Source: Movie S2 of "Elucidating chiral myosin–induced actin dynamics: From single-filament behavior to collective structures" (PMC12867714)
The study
The authors use in vitro motility assays with purified proteins, in which actin filaments are driven by myosin fixed to a coverslip. They examine how single filaments and dense populations of filaments move on the motor domain of a fast plant myosin, Chara corallina myosin XI (CcXI MD). There are no cells.

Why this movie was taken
It shows the assay at moderately high actin density. Unlabelled actin filaments (initial concentration 2.4 µM) mixed with a small fraction of fluorescently labelled filaments were bound to the CcXI MD surface without ATP. Unbound filaments were washed away and ATP buffer was added (3 mM ATP, 25 mM KCl, pH 7.4). Single greyscale fluorescence panel; bright signal is labelled actin. A text title card comes first. Playback is 5× real speed; scale bar 10 µm. A clock is printed at upper right, but its format and its relation to ATP addition are not stated. The paper gives directions of motion as seen from the objective (myosin) side.

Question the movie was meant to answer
How are the filaments arranged at this density with ATP present, and how, if at all, do they move over time?

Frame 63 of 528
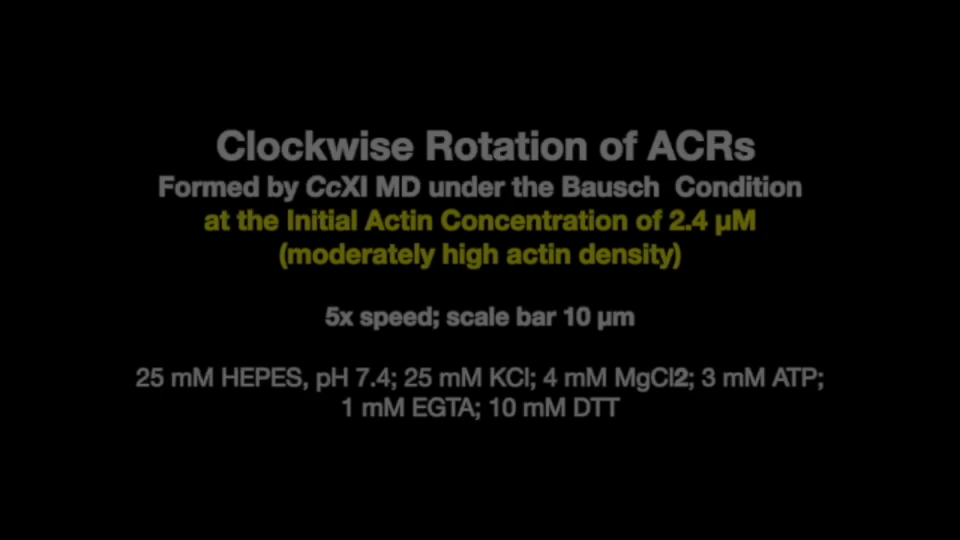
The system is a stripped-down version of the machinery behind cytoplasmic streaming in *Chara*: actin filaments lying on a surface coated with the motor domain of myosin XI, among the fastest known myosins. Each motor hydrolyses ATP, binds actin briefly, makes its power stroke and lets go. Because myosin XI is a plus-end-directed motor, fixed heads should drive each filament with its pointed (minus) end leading. Without ATP the heads hold actin in rigor, which is how the filaments were loaded; 3 mM ATP releases them to glide, while the low salt (25 mM KCl) should help keep them near the surface. Only a few filaments are labelled, so they act as tracers in a mostly invisible crowd.

In other dense motility assays, collisions between filaments can align them into streams and swirls. The experiment asks whether that happens here, and whether any turning has a preferred handedness, which would imply a chiral bias in the filament, the motor stroke or their interaction.

No actin is visible yet, only the title card, so the state of the filaments is unknown. The card announces clockwise rotation of "ACRs", probably ring-like actin assemblies; that is the authors' claim, still to be checked against the filaments themselves.

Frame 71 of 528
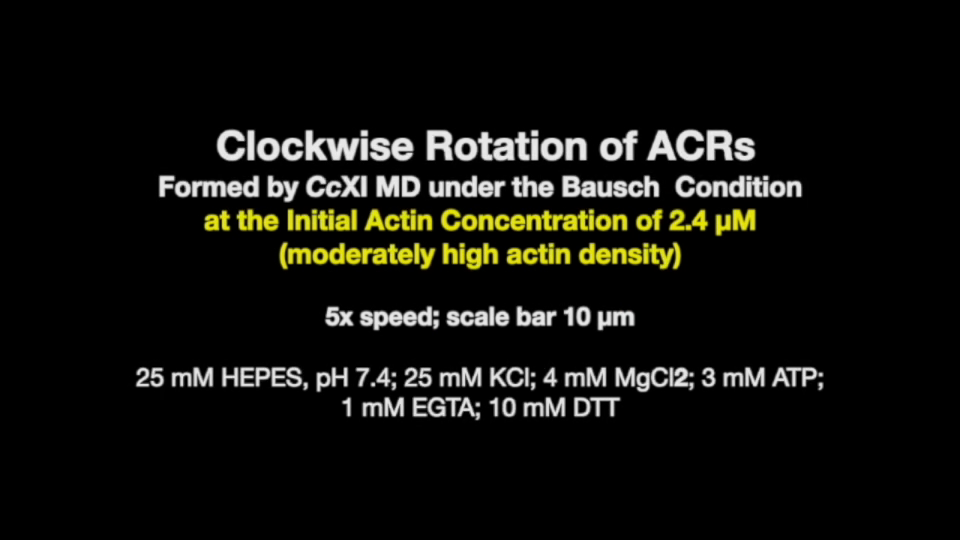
The actin and myosin are still out of view: only the title card is showing, so this interval says nothing about how the filaments are arranged or whether they move.

The card's buffer does help define the system. With 4 mM MgCl2 and 3 mM ATP, most of the nucleotide should be MgATP, the form myosin hydrolyses, so fuel is unlikely to limit gliding at first. EGTA keeps free calcium very low, and DTT keeps the proteins reduced. No crowding polymer such as methylcellulose is listed. If that list is complete, any alignment would have to come mainly from filaments colliding while the heads hold them near the surface, rather than from a polymer pushing them together. The "Bausch condition" probably refers to the Bausch group's earlier dense-filament assays, in which actin driven by muscle myosin fragments formed moving clusters, waves and swirls above a critical density.

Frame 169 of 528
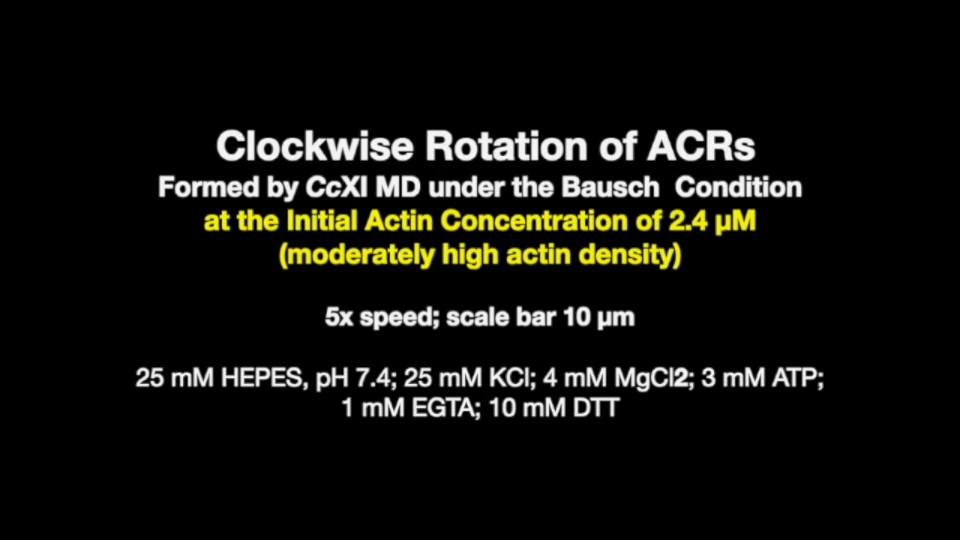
The actin–myosin system is still hidden behind the title card, so this interval adds no evidence about how the filaments are arranged or whether they move. Clockwise rotation remains a claim to test.

One property of the motor will matter for that test. In other work, *Chara corallina* myosin XI with a full lever arm drives actin at about 16–24 µm/s, but its motor domain alone, the construct used here, reaches only about 4.7 µm/s at 25 °C, because a shorter lever moves actin less per stroke [PMC8872768]. At that pace a filament would need about 10 s to travel once round a circle 15 µm across. If the filaments here glide similarly, a tracer should move about a micrometre between neighbouring images even at 5× playback, so the sense of rotation should be readable by following labelled filaments from image to image. The handedness also depends on the viewing side: clockwise from the myosin side is counterclockwise from the solution side.

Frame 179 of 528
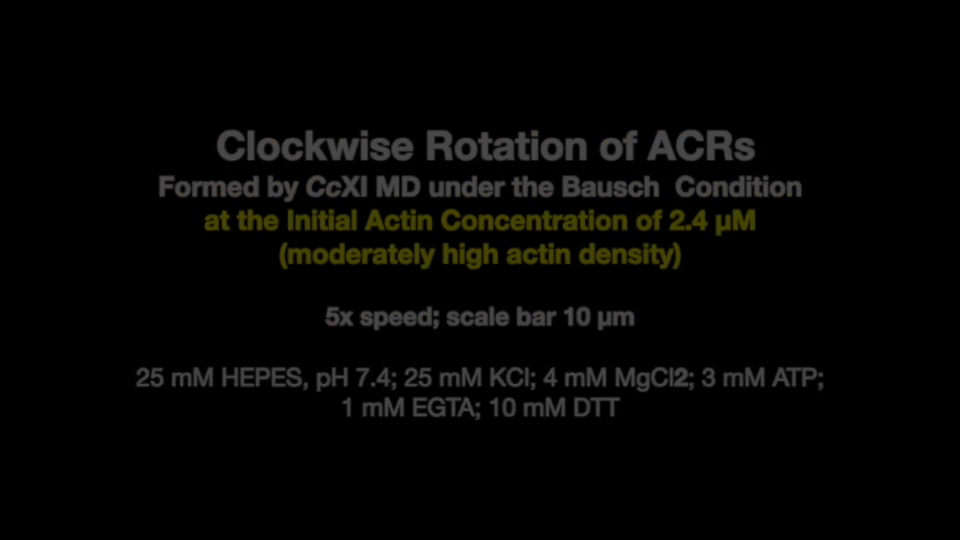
The actin and myosin remain unseen: the title card is fading to black, an editing transition and not a loss of labelled actin, so the arrangement and motion of the filaments are still unknown.

The first view of the filaments will need care, because the clock's relation to ATP addition is not given. If the filaments already lie in rings, the motors have probably been driving them for some time and the assembly step was missed. If they lie scattered in random directions, as expected just after rigor binding, the movie may capture collisions sorting them into order. Either way, a ring seen in a single frame would show only arrangement. Showing that myosin is driving circulation would take labelled filaments advancing along the ring in one consistent sense.

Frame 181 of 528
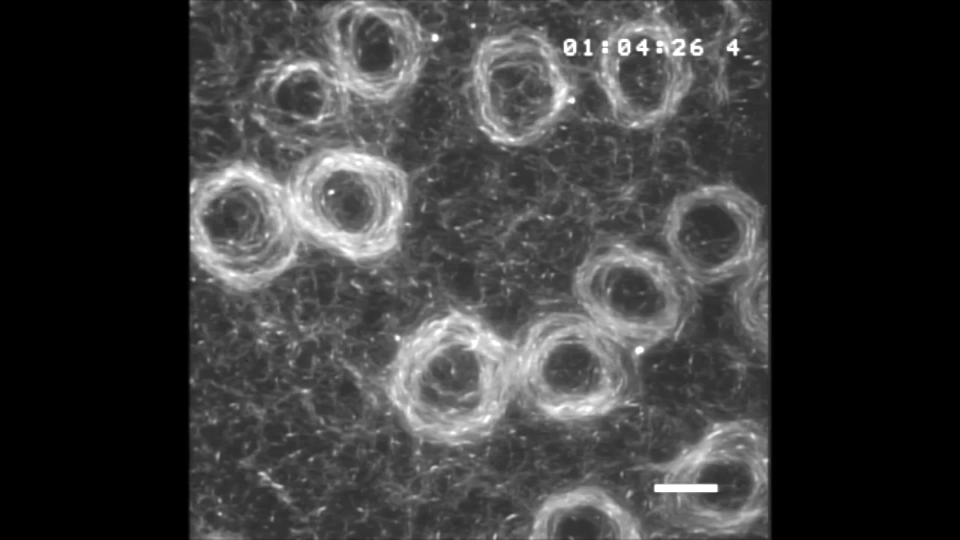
The actin has already sorted into two coexisting states: about a dozen dense rings, some cut off by the field edge, and a sparse, poorly aligned mesh of filaments between them. These are presumably the card's ACRs, so their assembly was missed. Labelled filaments curve along each ring in concentric, nearly parallel strands, forming a band several micrometres wide around a centre with less actin. Because the tracers are a small fraction of the actin, the brighter bands probably mark where the whole population is concentrated.

Most rings are similar in size, roughly 17–21 µm across their outer edges, with one smaller ring at the upper left. That suggests a preferred path curvature, perhaps from a turning bias in myosin-driven gliding, with collisions keeping neighbours aligned. Chance closure of streams might be expected to give more varied sizes. Several rings touch yet remain distinct. If touching rings turn in the same sense, their filaments would run in opposite directions at the contact. This single view shows order, but not yet rotation or handedness.

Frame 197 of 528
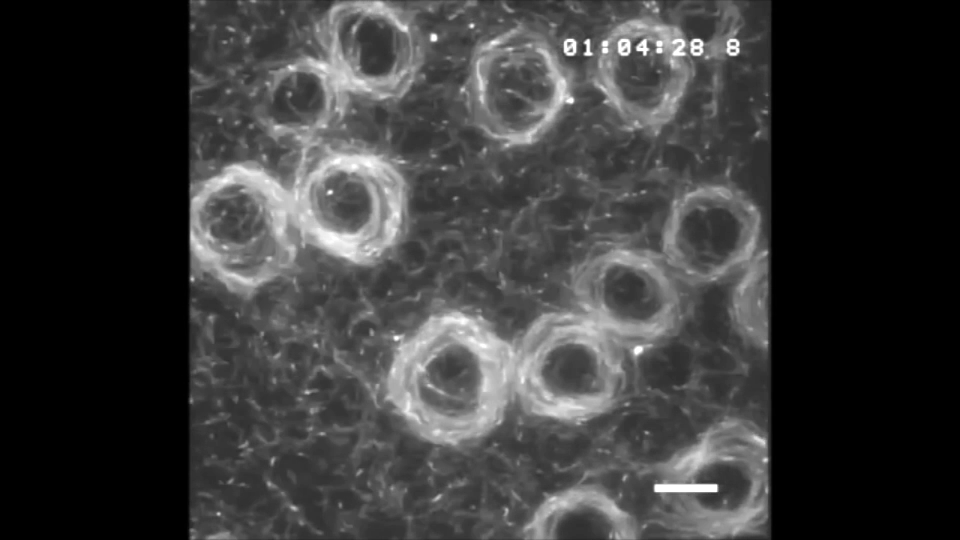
The rings are circulating: the filaments in them glide clockwise as displayed while the rings themselves stay in place. Over about 2.4 s, reading the clock as hours, minutes, seconds and tenths, labelled strands advance along the bands of all ten well-seen rings in the same sense, at 3.2–3.4 µm/s. That is close to the motor domain's known sliding speed (4.7 µm/s at 25 °C [PMC8872768]), so myosin drives them at near free-gliding pace despite the crowd. A lap of a typical ring would take about 13 s, so only a fifth of a lap passes here. Bright spots, probably stuck aggregates, stay put, so stage drift does not explain the motion.

Filaments also change lanes. The bright complete ring just right of the left-edge one goes from a polygonal to a rounder outline, its strands part into inner and outer bands, and strands appear between it and the smaller ring above. The mesh is redrawn without joining into streams, and a few filaments seem to curl into loops about 4–5 µm wide. In the companion movie of sparse filaments, single filaments also turn clockwise, on paths of roughly 3 µm radius, so a turning bias could supply the rings' handedness.

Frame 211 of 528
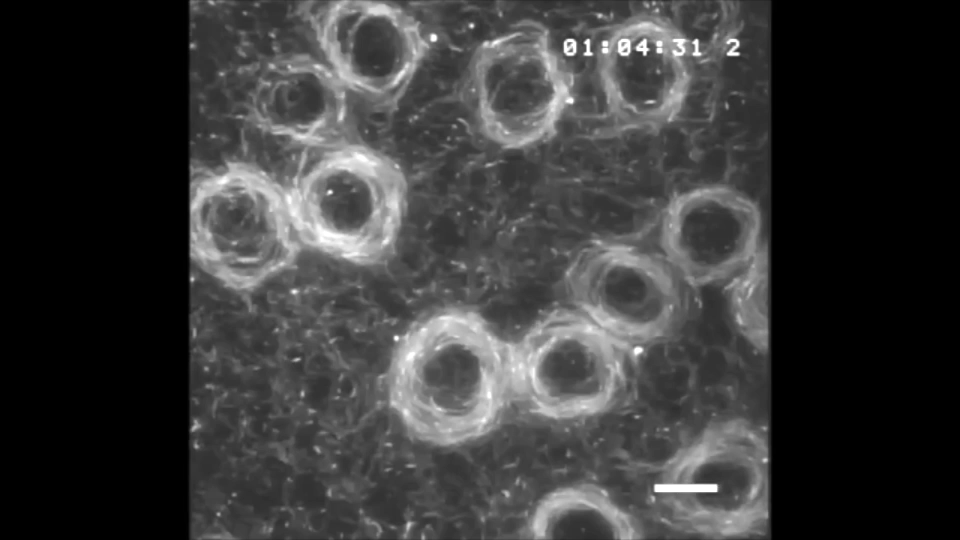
The rings keep circulating clockwise at about 3.4 µm/s while their filaments switch lanes, so each is a stable path with changing traffic rather than a fixed bundle. Over about 2.4 s, the small upper-left ring loosens: strands first spread outward on its free side, then nested arcs fill that side, widening it from roughly 11 to 14 µm. Filaments probably drift onto wider paths or join from the mesh, and these tracers cannot separate the two.

In the bright ring below it, the dark gap between inner and outer bands closes within about a second, so the banding was a passing fluctuation in filament packing, not lasting layers. The stuck spot inside that ring does not move.

Not every filament obeys the majority. In the ring near the right-hand side, a bright tracer runs counterclockwise from the top toward the left flank at about 3.3 µm/s, as fast as the filaments passing it. Motors push each filament with its pointed end leading, so this one probably has the opposite polarity and is tolerated rather than stopped. The mesh stays disordered.

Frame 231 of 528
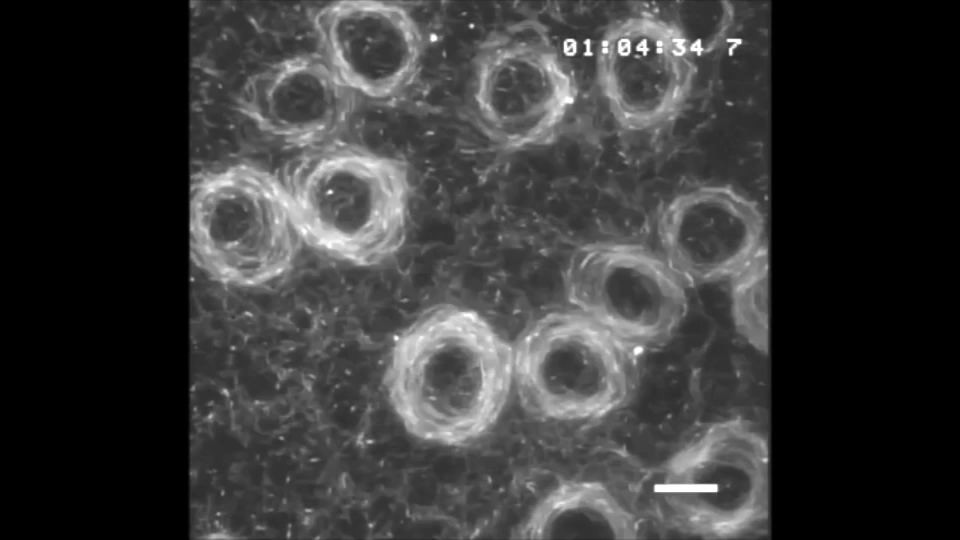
The rings keep turning clockwise as separate circuits whose outer paths overlap and part again. Over about 3.5 s, strands bridging the central pair persist for roughly the first 2 s, then clear, leaving a narrow dark gap. Where these two rings face each other, filaments on the left ring's side run one way and those on the right ring's side run the other, as two clockwise neighbours require. The opposed lanes lie only a micrometre or two apart, yet both keep moving.

The ring just right of the left-edge one gains loose nested arcs on its upper-left side, and strands crowd into its contact with the left-edge ring. The centres of both pairs barely move, so the rings are not merging or drifting apart.

The inner boundary stays clearer and steadier than the fraying outer edge. It lies wider than the roughly 3 µm radius on which single filaments turn in the companion sparse movie, so crowding probably sets it rather than a limit on turning.

The counterclockwise tracer in the right-hand ring continues round the left flank to the lower edge, so it is neither reversed nor expelled. Filaments in the mesh are redrawn repeatedly without aligning.

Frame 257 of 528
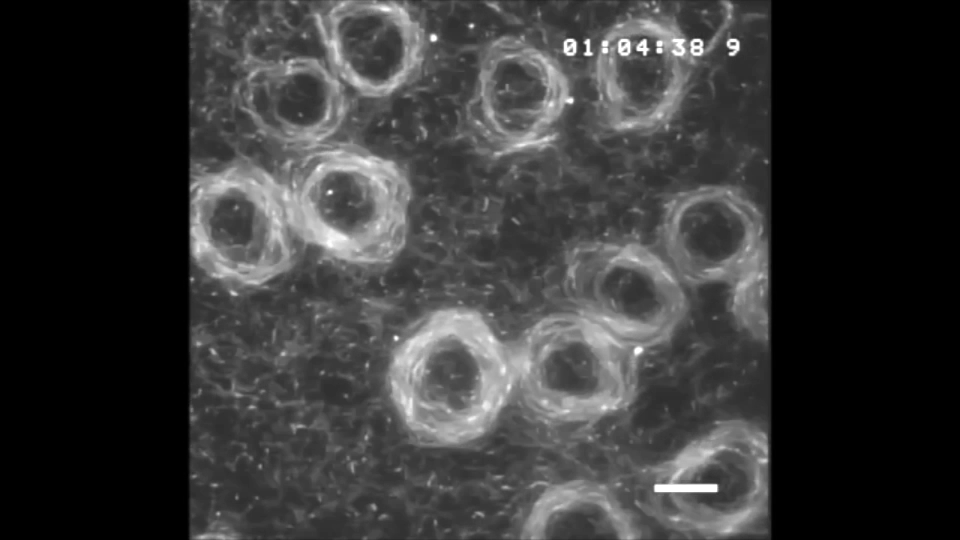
The rings keep exchanging filaments at their edges while turning clockwise at about 3.4 µm/s, so they are probably maintained by a balance of capture and escape rather than by permanent membership. Over about 4.2 s, the small ring at upper left gains open arcs on its outer left side. Nearly straight strands run along the lower edge of the upper-middle ring by the end, roughly tangent to it. Flow along that edge is leftward, so these strands are positioned to leave toward the lower left. Strands again bridge the gap between the central pair, so its clearing was temporary, and the rings remain separate.

Short, curved filaments also lie inside several rings. With the small loops suggested in the mesh, they fit filaments that can turn more tightly than the ring path when fewer neighbours constrain them.

The counterclockwise tracer in the right-hand ring can be followed into this interval, for about 9 s and most of a lap in all, so opposed traffic can persist inside a ring. The mesh between rings reshuffles without forming streams, so order persists only locally.

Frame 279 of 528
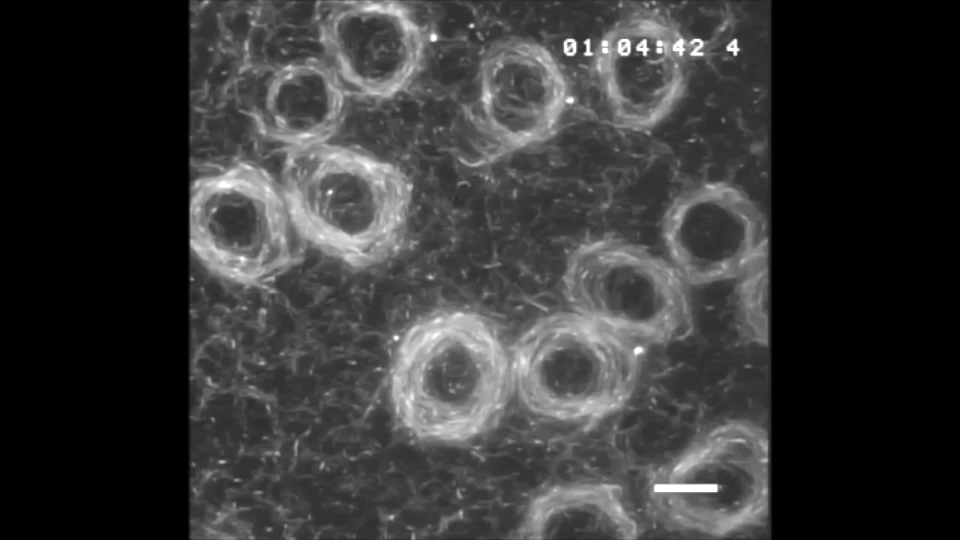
A bundle of filaments is leaving the upper-middle ring, the clearest escape so far. The tangential strands along its lower edge slide leftward with the clockwise flow, fail to follow the bend, and push out as a straight tail whose tip advances about 3 µm/s into the mesh. Because it moves at gliding speed and along its own length, motors are driving it out rather than a strand being dragged.

Over the same 3.5 s, the small upper-left ring keeps its inner circle while its open outer arcs thin and largely clear, so it shrinks from roughly 16 to 12 µm across, leaving a short tail on its lower left. Its filaments may have escaped into the mesh or moved inward; the tracers cannot distinguish these.

In the left-edge ring, a dense patch at the lower left moves clockwise by a couple of micrometres before it merges with the rest of the band, consistent with a cluster carried by the flow. In the brightest ring, a labelled filament also runs counterclockwise through the outer band, again without stopping the majority. The mesh reshuffles without forming streams.

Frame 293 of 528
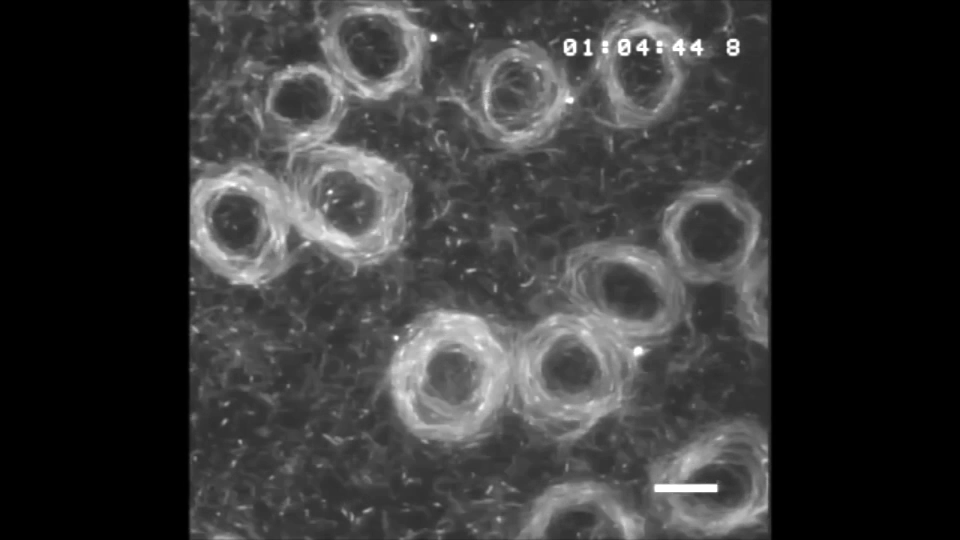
The escape from the upper-middle ring completes: its lower-left tail keeps moving outward for about 0.5 s, bends, and by about 1 s has lost its link to the rim and broken up in the mesh. A second loose strand points up and away from the ring's left side, and the upper-right ring trails strands leftward from its lower edge. Both lie where filaments overshooting a clockwise bend would leave, so they are probably further departures, although their own motion is not clear here. The rings therefore shed filaments tangentially, as expected when alignment with neighbours briefly fails to hold them to the curve.

In the ring just right of the left-edge one, a dense lower-left patch stays put for 2.4 s while filaments pass through it clockwise at about 3.4 µm/s. It is a standing crowded zone, like slow-moving density in traffic, so brightness can stay still even though filaments do not.

The right-hand ring becomes more angular, yet ring centres hold. Hooked filaments in the still-disordered mesh again suggest that single filaments can curve tightly.

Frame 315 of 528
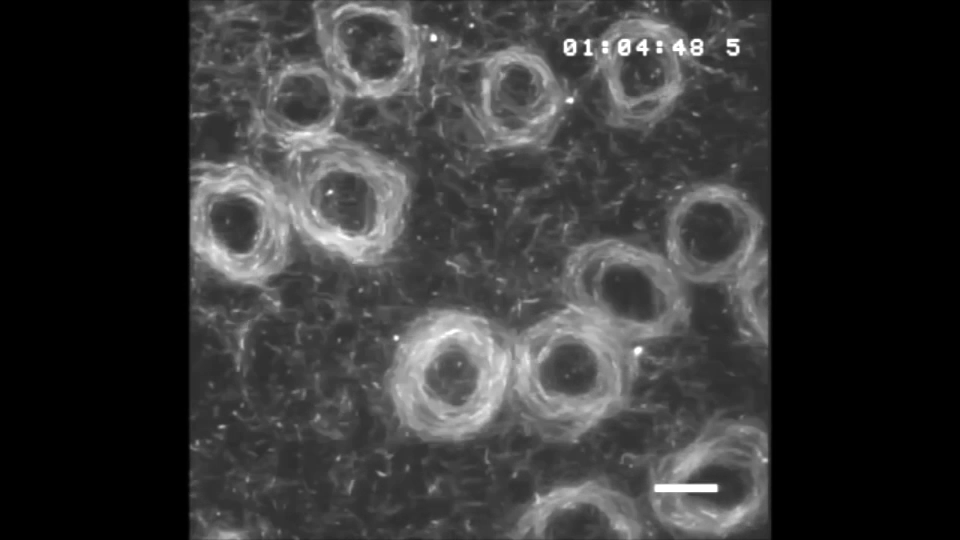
The rings continue to turn over their filaments without losing their form or their clockwise flow. Over about 3.7 s, the tails on the upper-middle and upper-right rings clear, as expected once escaping filaments have dispersed into the mesh.

Inside the upper-middle ring, curved filaments now outline a tighter loop, roughly 6 µm across, and these too advance clockwise at about 3 µm/s. That is close to the radius on which single filaments turn in the companion sparse movie, so inner filaments probably follow their own natural curvature, while those in the crowded band are held on a wider shared path. In the brightest ring, the inner edge instead sharpens as labelled strands line it.

The small upper-left ring's band loosens and dims, while strands crowd into its contact with the ring below. Because both rings turn clockwise, filaments meet head-on there; they may pass, or the two edges may simply overlap. The ring below keeps its dense lower-left zone, again a persistent crowd through which filaments move. The mesh reshuffles without aligning.

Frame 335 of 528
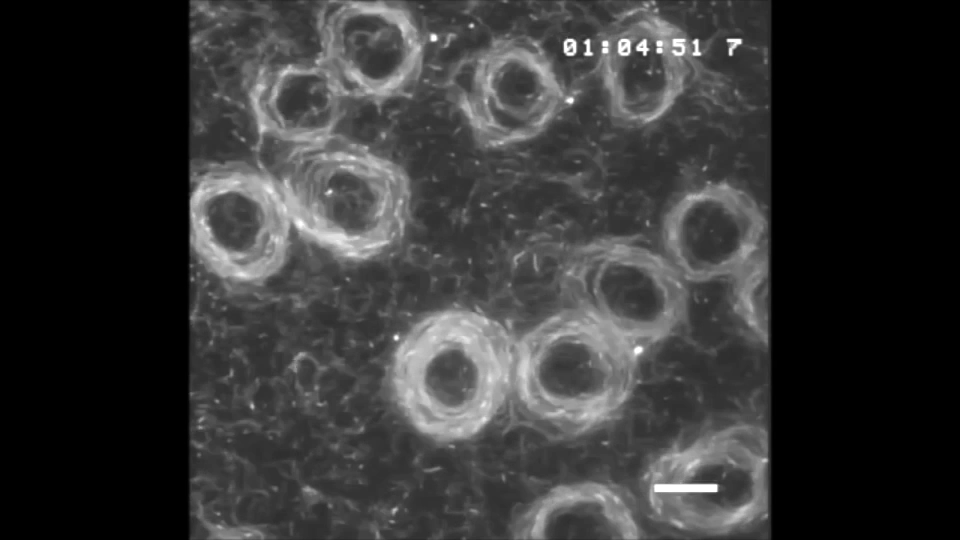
A dense group of filaments rides round the small upper-left ring with its clockwise flow. Strands crowded at its contact with the ring below are there at first; a dense zone then separates from them, passes the lower left and reaches the left flank over about 2–3 s. It travels at about 3 µm/s, the gliding speed of the labelled filaments themselves, so it is a cluster being carried by motors rather than different tracers lighting up in turn.

The ring then sheds its rounded outline, becoming angular with open left arcs and a thin strand running down toward the two rings below. The strand's own direction is not clear in this interval, so it could be filaments joining or leaving. The ring beneath opens into separate arcs while its lower-left edge stays dense.

Loose strands return to the left of the upper-middle ring and appear right of the upper-right one, so exchange continues. In the ring just right of the left-edge one, a lone tracer runs counterclockwise against the majority. A loop about 4–6 µm across in the mesh again suggests tight turning without a ring's crowd.

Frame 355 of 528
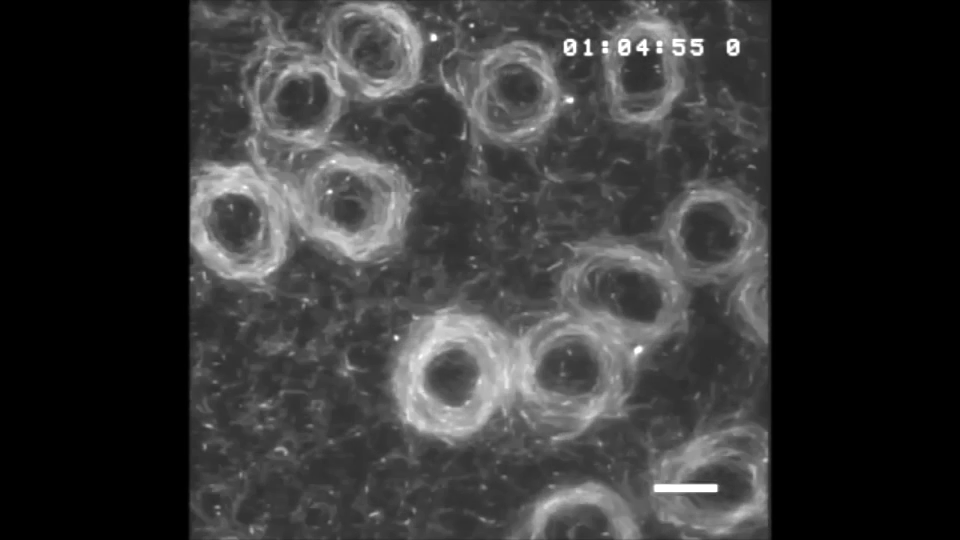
Filaments move along a link between rings. Bright actin in the strand hanging from the small upper-left ring's left flank shifts mainly downward at roughly 3 µm/s, toward the two rings below. That is against the small ring's clockwise flow but in line with the left-edge ring's facing side, so it probably carries filaments from one neighbourhood to the other. At this pace a single filament or short bundle needs about 3 s to cover the strand's 10 µm, so its 3.3 s lifetime does not require a shared track.

In the ring just right of the left-edge one, the brightest patch moves clockwise along the contact for about 1.1 s, at roughly 3 µm/s, then disperses as the band becomes more even. That is ordinary gliding speed, so it is a cluster travelling with the flow. A lone counterclockwise tracer persists in the same ring for several seconds.

The small ring rounds up again, while a long hooked strand forms left of the upper-middle ring. Ring centres hold, clockwise circulation continues at about 3.4 µm/s, and the mesh stays unaligned.

